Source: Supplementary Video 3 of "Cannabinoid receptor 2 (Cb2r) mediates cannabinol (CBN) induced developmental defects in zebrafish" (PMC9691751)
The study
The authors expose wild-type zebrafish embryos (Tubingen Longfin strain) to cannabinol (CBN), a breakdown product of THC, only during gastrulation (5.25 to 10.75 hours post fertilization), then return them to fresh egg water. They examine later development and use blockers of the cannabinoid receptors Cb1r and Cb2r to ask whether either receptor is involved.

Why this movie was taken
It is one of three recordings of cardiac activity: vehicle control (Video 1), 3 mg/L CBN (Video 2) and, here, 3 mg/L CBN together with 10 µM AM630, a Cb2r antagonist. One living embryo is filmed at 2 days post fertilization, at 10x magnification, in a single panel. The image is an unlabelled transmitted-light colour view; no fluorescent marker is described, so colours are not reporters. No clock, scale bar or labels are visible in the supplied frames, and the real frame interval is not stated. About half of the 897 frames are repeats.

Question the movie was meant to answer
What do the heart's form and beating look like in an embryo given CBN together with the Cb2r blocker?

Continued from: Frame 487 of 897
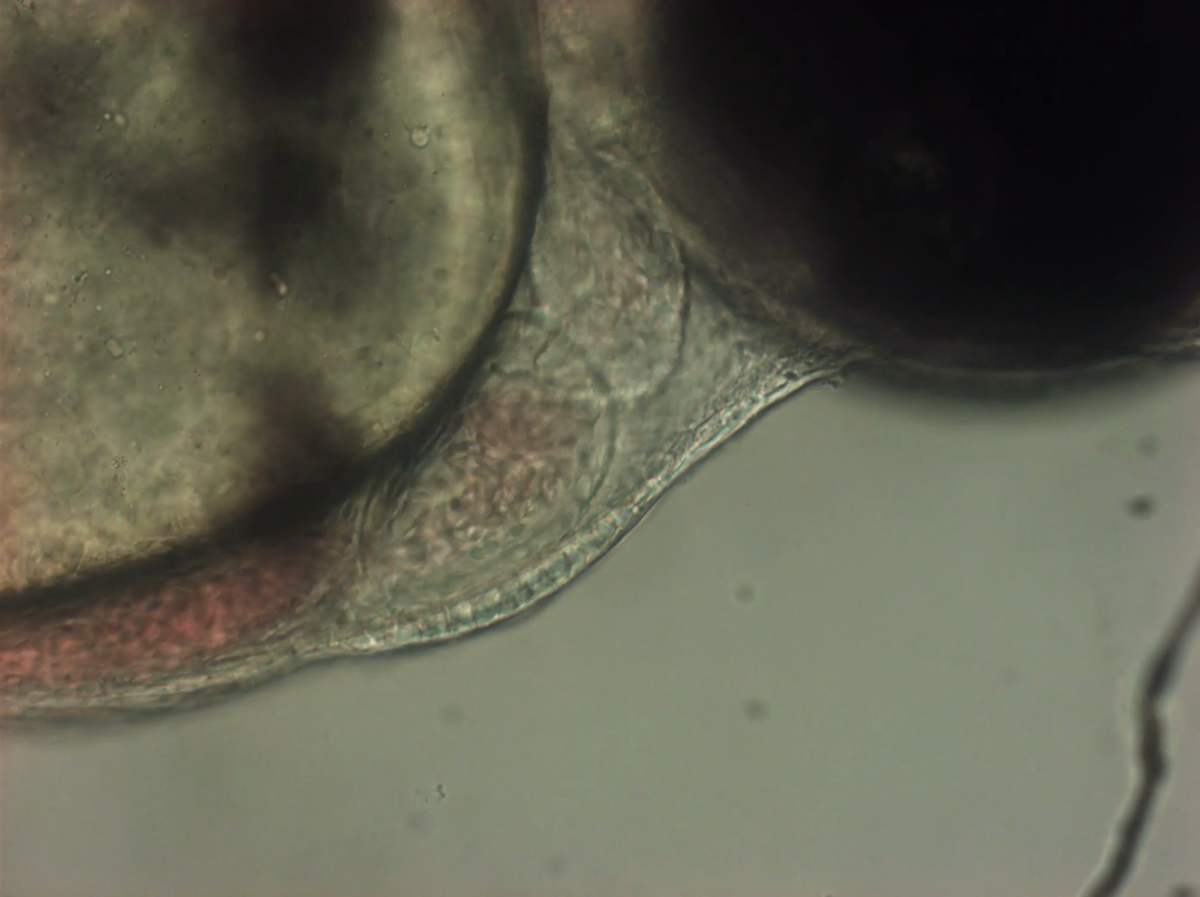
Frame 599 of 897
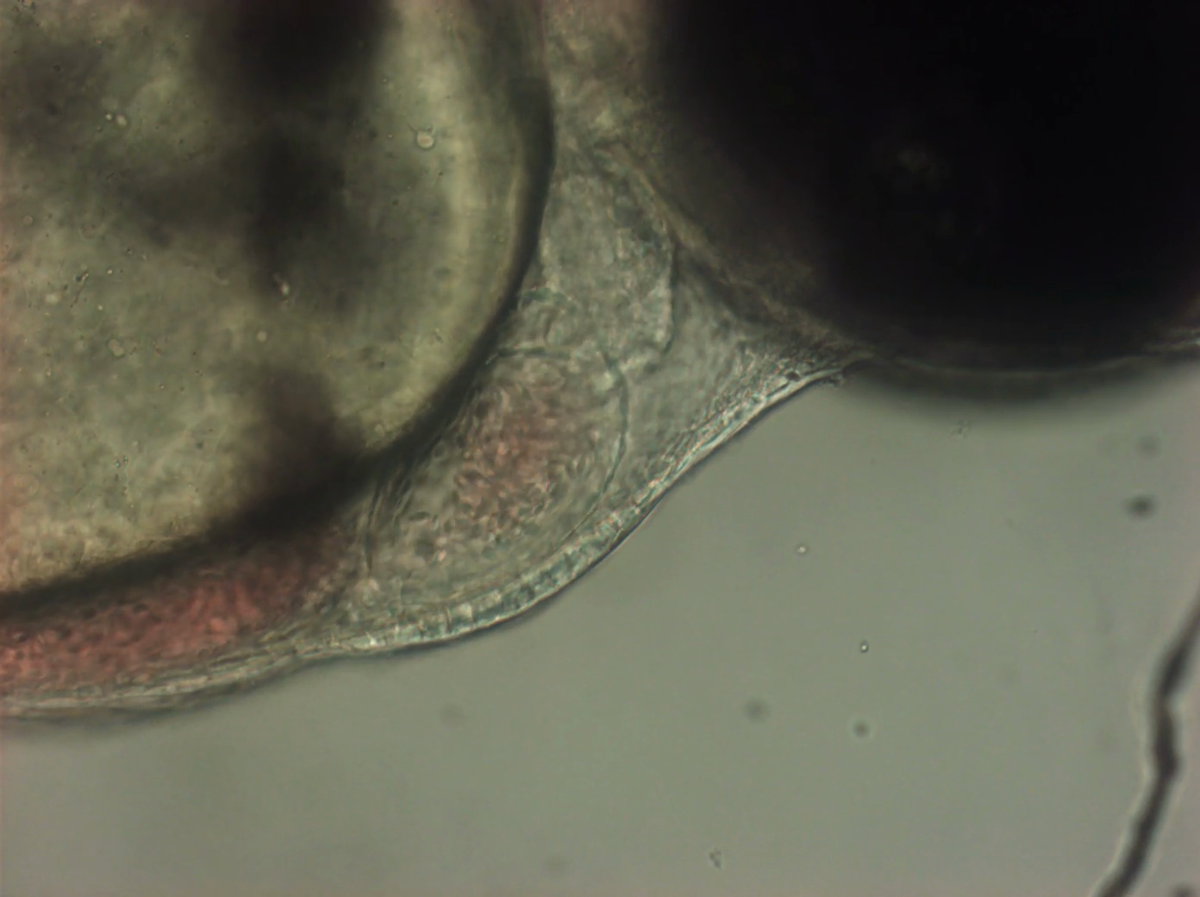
The heart completes six more beats without a change in order or visible strength. In each, the atrium clears within a few frames, the ventricle packs with red cells just after (499, 517, 535, 553, 571 and 589), and the ventricle then shrinks and pales while the atrium refills. Each ventricular peak follows an atrial emptying, so every atrial beat is conducted. Peaks lie 18 frames apart, the most even stretch so far.

Views about 18 to 19 frames apart, just over one cycle, catch late ejection again and again. The ventricle holds scattered red cells at 487 and 506, is paler from 524, and is nearly clear by the current frame. This slow advance supports reading 487 as late ejection.

By the current frame the ventricle has narrowed further and the canal boundary lies nearer the outflow, with a pale zone between it and the atrial blood. Near end-systole, this again fits the shortening ventricle lengthening the atrium. Ventricular emptying shows no obvious weakening, and the pericardium remains without visible swelling.

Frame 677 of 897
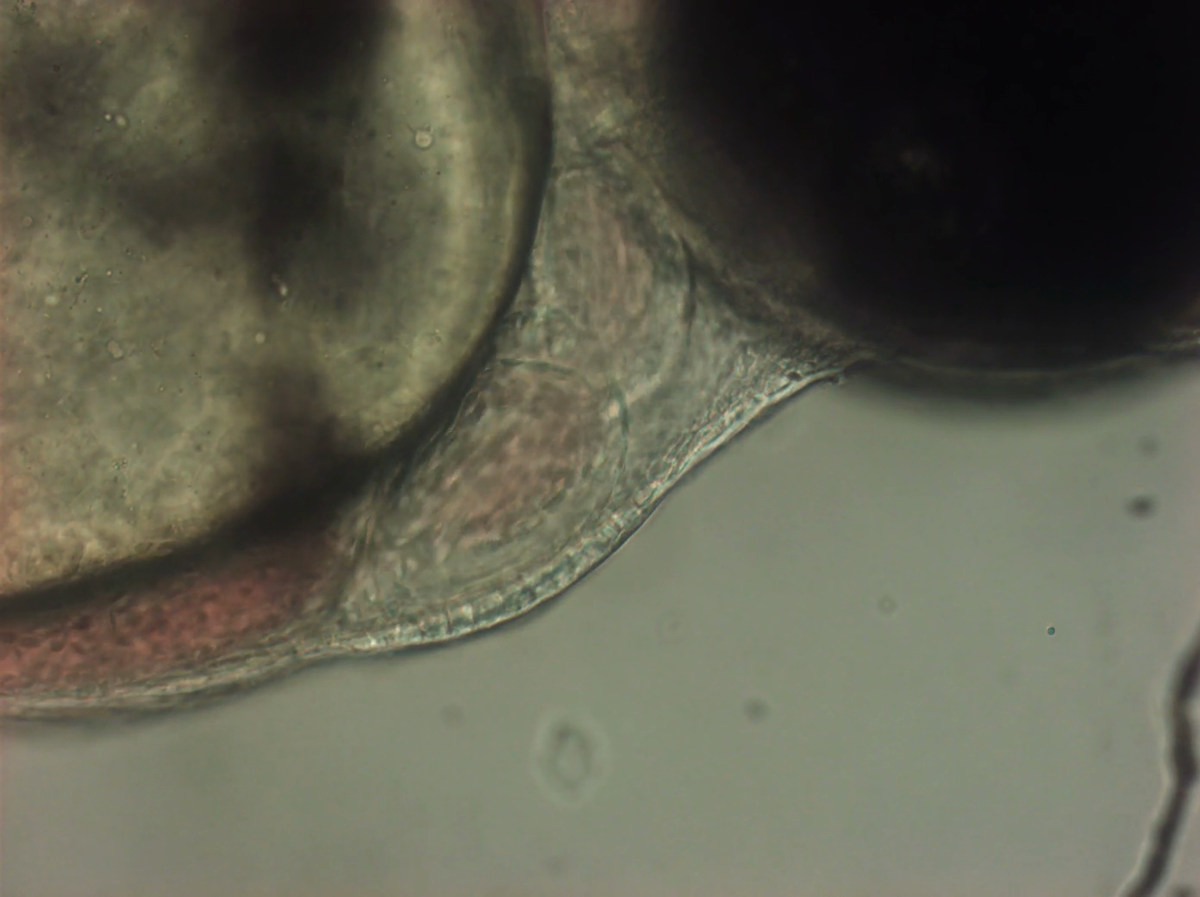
The heart completes a little over four beats and is refilling its ventricle ahead of the next atrial emptying. Each atrial emptying still leads to a full ventricle and an ejection. The recording itself jumps between 665 and 667, where floating material appears at once and the ventricle looks slightly fuller again, so that one cycle's apparent lengthening to about 20 frames should not be read as a pause in the heart.

Atrial contraction shows its result at 625: a nearly clear atrium and a packed ventricle. During the ejection at 661 to 665, atrial refilling and ventricular emptying overlap. At 663 the ventricle has lost about a third of its blood signal while the atrium has regained about half; by 665 the ventricle has lost nearly two-thirds and the atrium regained about three-quarters. Relaxation of the atrial wall, venous pressure and the pull of the shortening ventricle could all contribute, and their timing here does not separate them.

In the current frame, streaked cells occupy the relaxing ventricle and atrial cells also blur, so the atrial squeeze may be starting. The canal boundary remains sharp, leaving the source of this early refilling unresolved. No pericardial swelling has appeared.

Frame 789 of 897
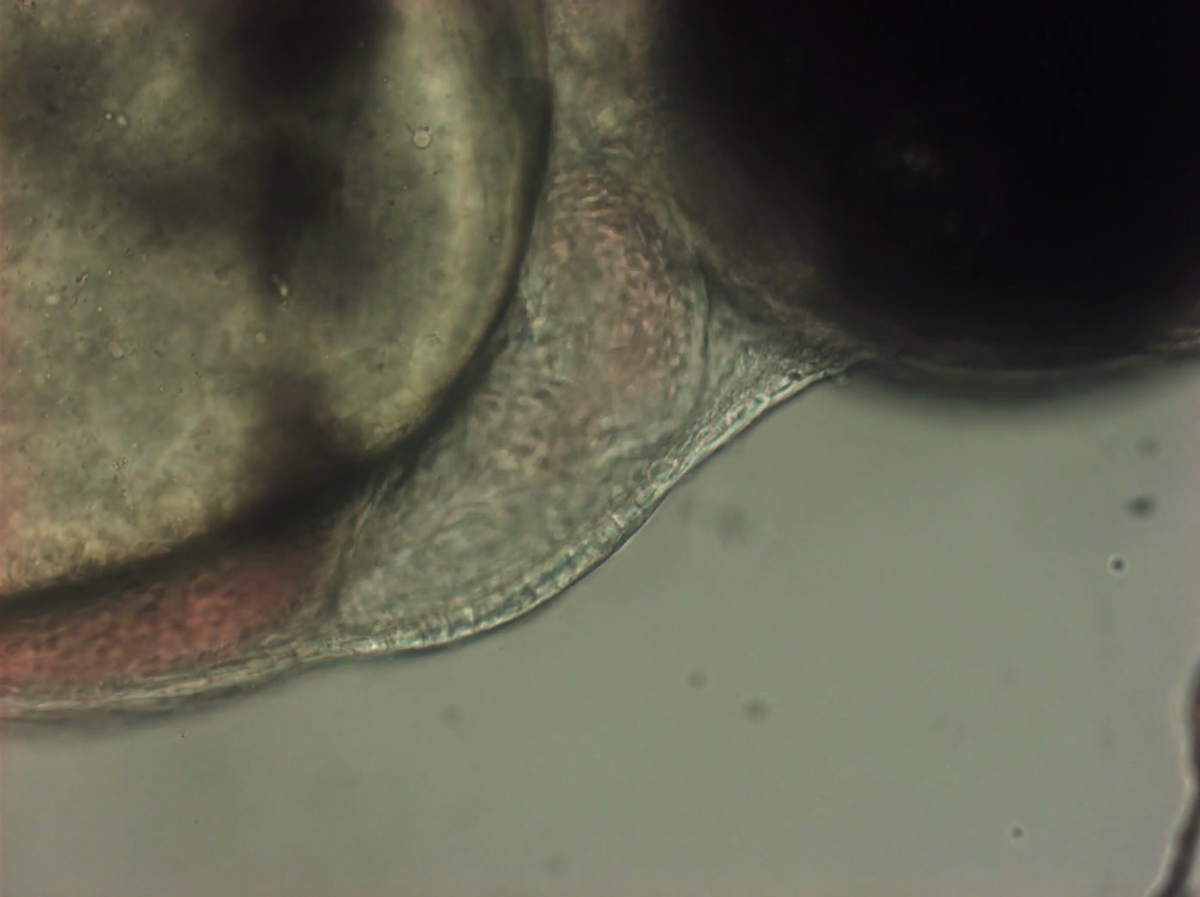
The heart completes about six more beats and is again late in atrial contraction, with red cells trailing from a mostly cleared atrium through the open canal into a distended ventricle. Successive beats stay even, at about 18 to 18.5 frames, each with one atrial emptying followed by one ventricular ejection.

Views near one cycle apart keep returning to the filling phase. At 677, 714 and 770 a sharp canal boundary separates the atrial blood from a partly refilled ventricle, whereas at 696, 733 and 789 that boundary has gone and blood is passing through. This alternation reflects small differences in spacing across a very brief atrial squeeze, since the beats themselves are regular.

The ventricle gains blood in two steps. By 677 and 713 it already carries about two-fifths of its full blood signal while the atrium is still almost full. The larger, faster gain comes with the atrial squeeze, ending with a packed ventricle at 752. Blood signal is only a proxy for volume, and the source of the first step is unresolved. Ejection then draws the wall in and clears the chamber after each peak. No pericardial swelling has appeared.

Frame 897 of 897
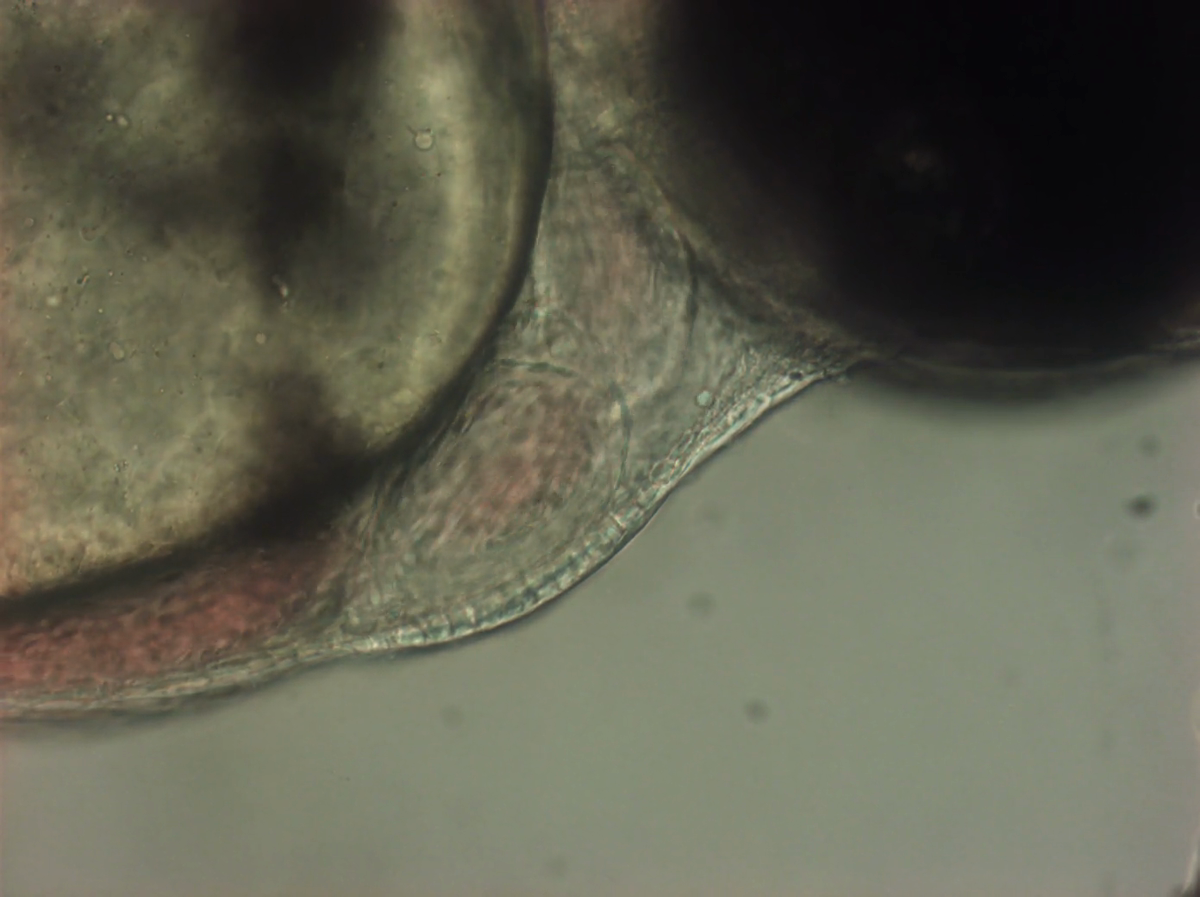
The heart completes about six more beats, and its steady rhythm shows up as a slow backward drift through the filling phase. The views lie 18 frames apart, so each falls slightly earlier in a cycle that is a little longer, about 18.4 frames.

Read in reverse, they trace ventricular filling. At 897 and 879 the atrium is still almost full behind a sharp canal boundary, yet the small ventricle already holds about two-fifths of its full blood signal. By 861 and 843 the atrium has begun to lose blood, by 825 and 807 blood is passing through the canal, and at 789 the ventricle is distended. Atrial contraction thus supplies the larger, faster part of filling, after a sizeable earlier contribution of unresolved source. No beat is missed.

By the end, this embryo has two strongly contracting, coordinated chambers and no visible pericardial swelling. The companion embryo given CBN alone looks very different, with a greatly swollen pericardium and a thin, stretched heart without visible blood pools, while the vehicle control is compact and blood-filled like this one. That fits rescue by Cb2r blockade, but one embryo per group cannot establish it. Looping cannot be judged well from this view.

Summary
The heart works as a two-stage pump. Blood from the yolk vein fills the atrium, the atrium squeezes it through the atrioventricular canal, and the ventricle then ejects it toward the head. Both chambers hold blood at frame 1, and by frame 23 their alternation identifies them.

In each beat, the ventricle packs with red cells as the atrium clears (frames 23, 99, 209). It then shrinks and pales while the atrium refills (frames 163, 487). Atrial emptying runs from inflow toward canal (frames 99, 153), as expected if pacemaker cells at the venous pole start each beat and conduction slows at the canal. Refilling also starts at the inflow end (frames 43, 194), and a cell trail leads from the vein at frames 105–107, so venous return is the atrium's main source.

The cycle is nearly 19 frames in the first eight beats, about 18 in mid-movie and 18.4 at the end. The 49 ventricular filling peaks each accompany one atrial emptying. No dropped ventricular response, weakening or visible pericardial swelling appeared. One longer interval, near frame 666, coincides with a jump in the recording. At frame 897 the ventricle is partly refilled above a full atrium.

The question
The movie answers much of it. In this embryo given CBN plus AM630, the heart has two distinct chambers that contract in order, with regular one-to-one coupling and strong emptying. The filled ventricle at frames 99 and 209, against the small, pale one with a full atrium at 163 and 487, shows this best. Frames 1 and 897 show a pericardial cavity without obvious swelling.

The companion movies give the contrast. The control embryo (Video 1) also has a compact cavity and blood-filled chambers, beating about every 16.5 frames. The embryo given CBN alone (Video 2) has a greatly swollen pericardium and a thin, stretched heart without visible blood pools, beating about every 33 frames. If all three play at the same frame rate, the beat with AM630 (about 18 frames) is close to control and CBN alone is about half as fast. This fits rescue through Cb2r blockade, but each movie shows one embryo, so it needs more animals.

Looping is poorly judged because the chambers overlap in this view, and rate in beats per minute cannot be given without the frame interval.

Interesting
First, red cells appear in the relaxing ventricle while the atrium is still full (frames 73, 111, 261, 897), reaching about two-fifths of the ventricle's full blood signal before the atrium empties. They may fall back from the outflow tract or enter early through the canal. The outflow half regains signal slightly ahead of the canal half, but the source is unresolved. High-speed tracking of labelled red cells, with optical sectioning of the canal and outflow, would separate these.

Second, atrial refilling begins at the inflow end as ejection begins (frames 156, 194) and then overlaps it; the atrium has regained about half its blood signal when the ventricle has lost about a third (frame 663). Atrial relaxation, venous pressure and the ventricle's pull could all contribute, and timing alone does not separate them. Flow mapping, including in hearts with a silenced ventricle, would test this.

Third, infolded walls narrow the canal during ejection (frame 487), and its boundary disappears as blood crosses (153, 209). These may be endocardial cushions acting as an early valve. Their identity is uncertain. Imaging endocardial and myocardial reporters while measuring backflow, across all treatments, would test cushion function.

